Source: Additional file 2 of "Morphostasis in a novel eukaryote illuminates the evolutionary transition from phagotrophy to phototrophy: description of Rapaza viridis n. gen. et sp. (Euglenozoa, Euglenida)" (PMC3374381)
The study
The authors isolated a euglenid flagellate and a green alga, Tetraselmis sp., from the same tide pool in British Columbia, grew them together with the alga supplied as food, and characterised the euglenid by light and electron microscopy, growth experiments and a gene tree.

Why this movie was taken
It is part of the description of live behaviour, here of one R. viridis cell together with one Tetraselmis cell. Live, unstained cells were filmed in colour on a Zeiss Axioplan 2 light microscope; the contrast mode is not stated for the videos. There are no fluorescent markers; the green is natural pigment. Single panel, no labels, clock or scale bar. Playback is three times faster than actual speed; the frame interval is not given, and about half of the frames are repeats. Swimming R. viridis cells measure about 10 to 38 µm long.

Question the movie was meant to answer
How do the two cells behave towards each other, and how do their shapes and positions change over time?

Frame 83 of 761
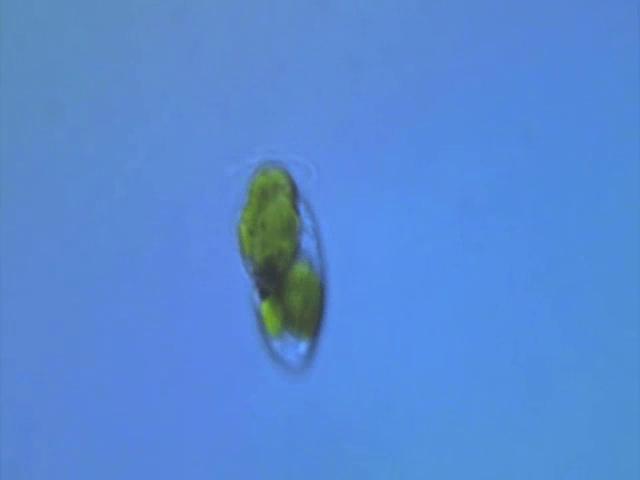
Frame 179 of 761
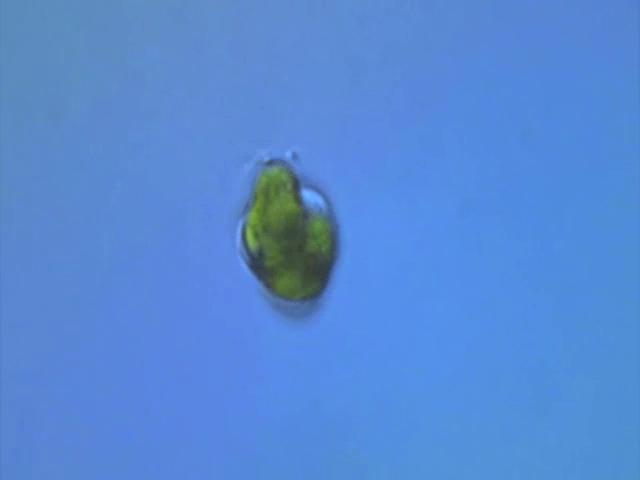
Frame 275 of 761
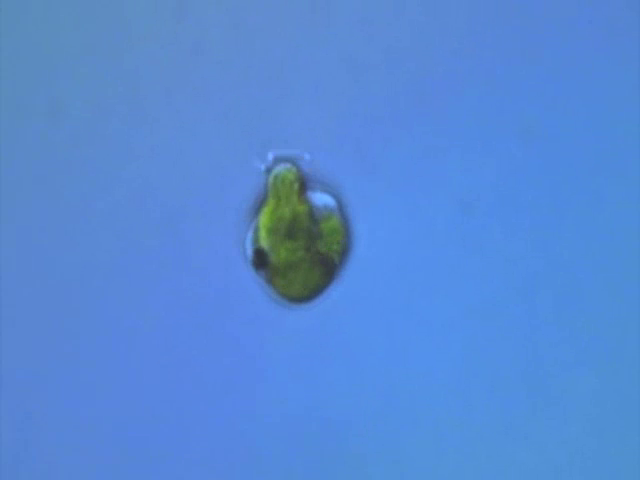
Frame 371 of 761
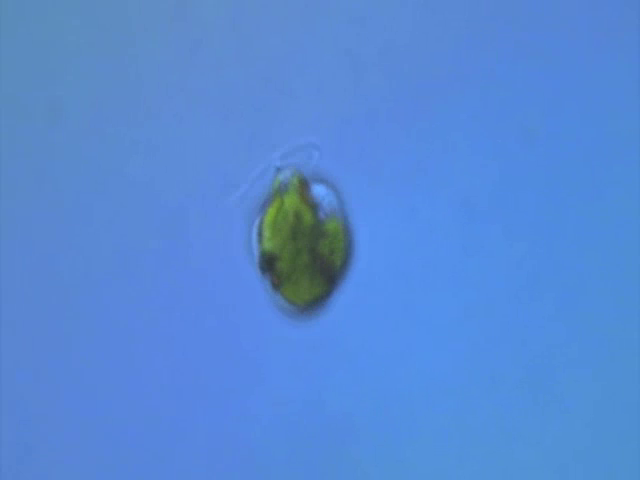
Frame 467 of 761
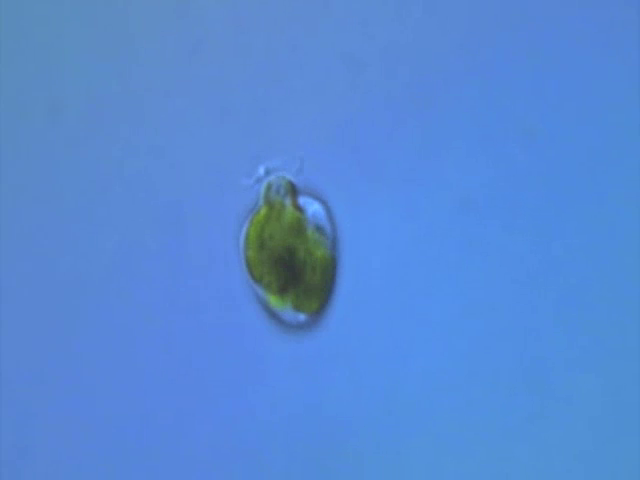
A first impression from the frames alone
Ingestion may advance as a ratchet: reversible body pumping accompanied by irreversible loss of exposed prey. Seen in frames: Rapaza repeatedly rounds up and re-lengthens, yet from about frame 305 the alga no longer returns to its earlier exposed length. Compare the stretches at 87 and 196 with those at 391 and 565. Early cycles (87 to 239) give little net gain and later ones give more, so progress looks stepwise. Established: in flexible euglenids, sliding pellicle strips change body shape. Inference: the body stroke is reversible, so something at the feeding opening must hold each gain, such as a rim that grips during re-extension. The background does not explain how prey this large is pulled in. Weaker stretches, or independent continuous pulling by the feeding apparatus, are alternatives.

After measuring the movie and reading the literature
Alga slips in and out while being swallowed
In one filmed predator swallowing one alga, the part still sticking out shrinks and grows with each body squeeze, big early squeezes give back their gain, and the slow net progress shows no clear ratchet step.

The ratchet claim needs three things: inward movement in one phase of the stroke, gains that are held, and a loss of exposure that weaker strokes or tilt cannot explain. The first is seen. The second fails early. The third is only partly met. All of this is one predator and one alga, and no second capture was available (0 of 1 other movie).

Rapaza viridis pumps its body while it swallows Tetraselmis. Pair length rises and falls about ten times while width moves in the opposite sense and a volume proxy stays nearly constant, so this is mainly shape change. Some defocused ends show tilt.

I read the exposed alga on shuffled tiles with hidden frame numbers; ten repeats had an SD of 4.1 px. Exposure fell in 13 of 19 shortening intervals and rose in 15 of 20 lengthening intervals. Thus rounding carries the lip towards the prey apex, and lengthening carries it back. Pair length contains the exposed part; against predator length alone the correlation drops to 0.47, and after frame 266 the link to width is weak (-0.16).

Gains were not held early. All 3 large strokes before 265 brought the exposed alga back to 44-50 px, after it had been as short as 16-25 px. No later stroke of 5 did so. Yet the later strokes were weaker, and the one weak early stroke also reached only 25 px. With the stroke as the unit (n = 9), peak length predicts exposure (rho 0.78) and the remaining early-late difference is not clear (3.5 px, p = 0.24). The step is therefore not shown.

A net gain does exist. At matched pair length of 134-153 px, exposure falls with time from 21-29 to mostly 14-17 px (n = 16, rho -0.76); at 153-170 px rho is -0.66, and at 170-195 px -0.47, not clear on its own. It looks gradual. Per-cycle residuals are not monotone.

A rim that grips at each stroke is contradicted by the early give-back. A threshold set by prey width remains possible, but my width test below the lip was uninformative. A steady pull by the feeding rod, and prey leaving its wall, are not excluded.

The source paper already states that repeated peristaltic euglenoid movement facilitates ingestion and cites this movie. Its figures add no time course. What is left as new is a small measured detail in one pair.

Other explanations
1. Retention threshold: after about 265-305 lengthening no longer re-exposes the prey, for example because its wide part is inside the lip (about 0.2). For: 0 of 5 later strokes re-expose beyond 29 px; the neck at the lip narrows in the rounded state from about 67 to 36-50 px. Against: stroke-level test after length correction p = 0.24; the width-below-lip test was capped at 75 px by my filter and is uninformative.
2. Gripping rim that holds each gain (about 0.05). Against: 3 of 3 large early strokes give the gain back, for example 24 to about 49 px between 221 and 253. The rim was not imaged.
3. Continuous pull by the feeding rod, the stroke only modulating it (about 0.1). For: gradual length-matched decline. Against: nothing decisive; not distinguishable here.
4. Tilt or lip-reading artefact (about 0.05). Against: constant volume proxy with widening; 4 px repeat SD against a 20-25 px swing. For: defocused ends at 45 and 457; lip faint in long frames.
5. Prey body leaving its wall, so the late neck is partly empty theca. For: clear grainy neck late, theca protruding in Figure 1D. Against: the green-gap measure gave no trend. It may coexist with the best explanation.

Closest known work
PMC3374381 (source, opened; nearest): same movie and the general claim that repeated peristaltic euglenoid movement drives ingestion. Left as new: only the measured to-and-fro exposure and gradual length-matched loss in one pair. PMC6283989 (EuMoBot, opened around feeding and peristalsis terms): euglenoid movement as a peristalsis-like wave for locomotion; no prey ingestion in the passages returned. PMC9027189 (Colpodella, abstract only, not opened): myzocytosis, not engulfment by body strokes. Ten searches found no openly licensed measurement of prey exposure against euglenid body strokes; literature outside PMC could not be checked.

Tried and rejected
Convex-hull notch tracking failed in elongated and late frames. First shuffled tiles were too small and badly centred. Apex-to-first-green gap gave no clean trend. Width below the lip was capped at 75 px and is uninformative. My first draft said exposure was given back in nearly all early cycles and put the wide-part threshold first at 0.65; the stroke-level test (n = 9, p = 0.24) and the weak early stroke made me withdraw that. Frames after 590 were not measured because the pair turns. No real-time rates, since the frame interval is unknown. The decoded set keeps every second frame; no adjacent kept pair was identical. Tests the claim needs but that cannot be run here: many captures, and imaging of lip, pellicle and feeding rod during ingestion.

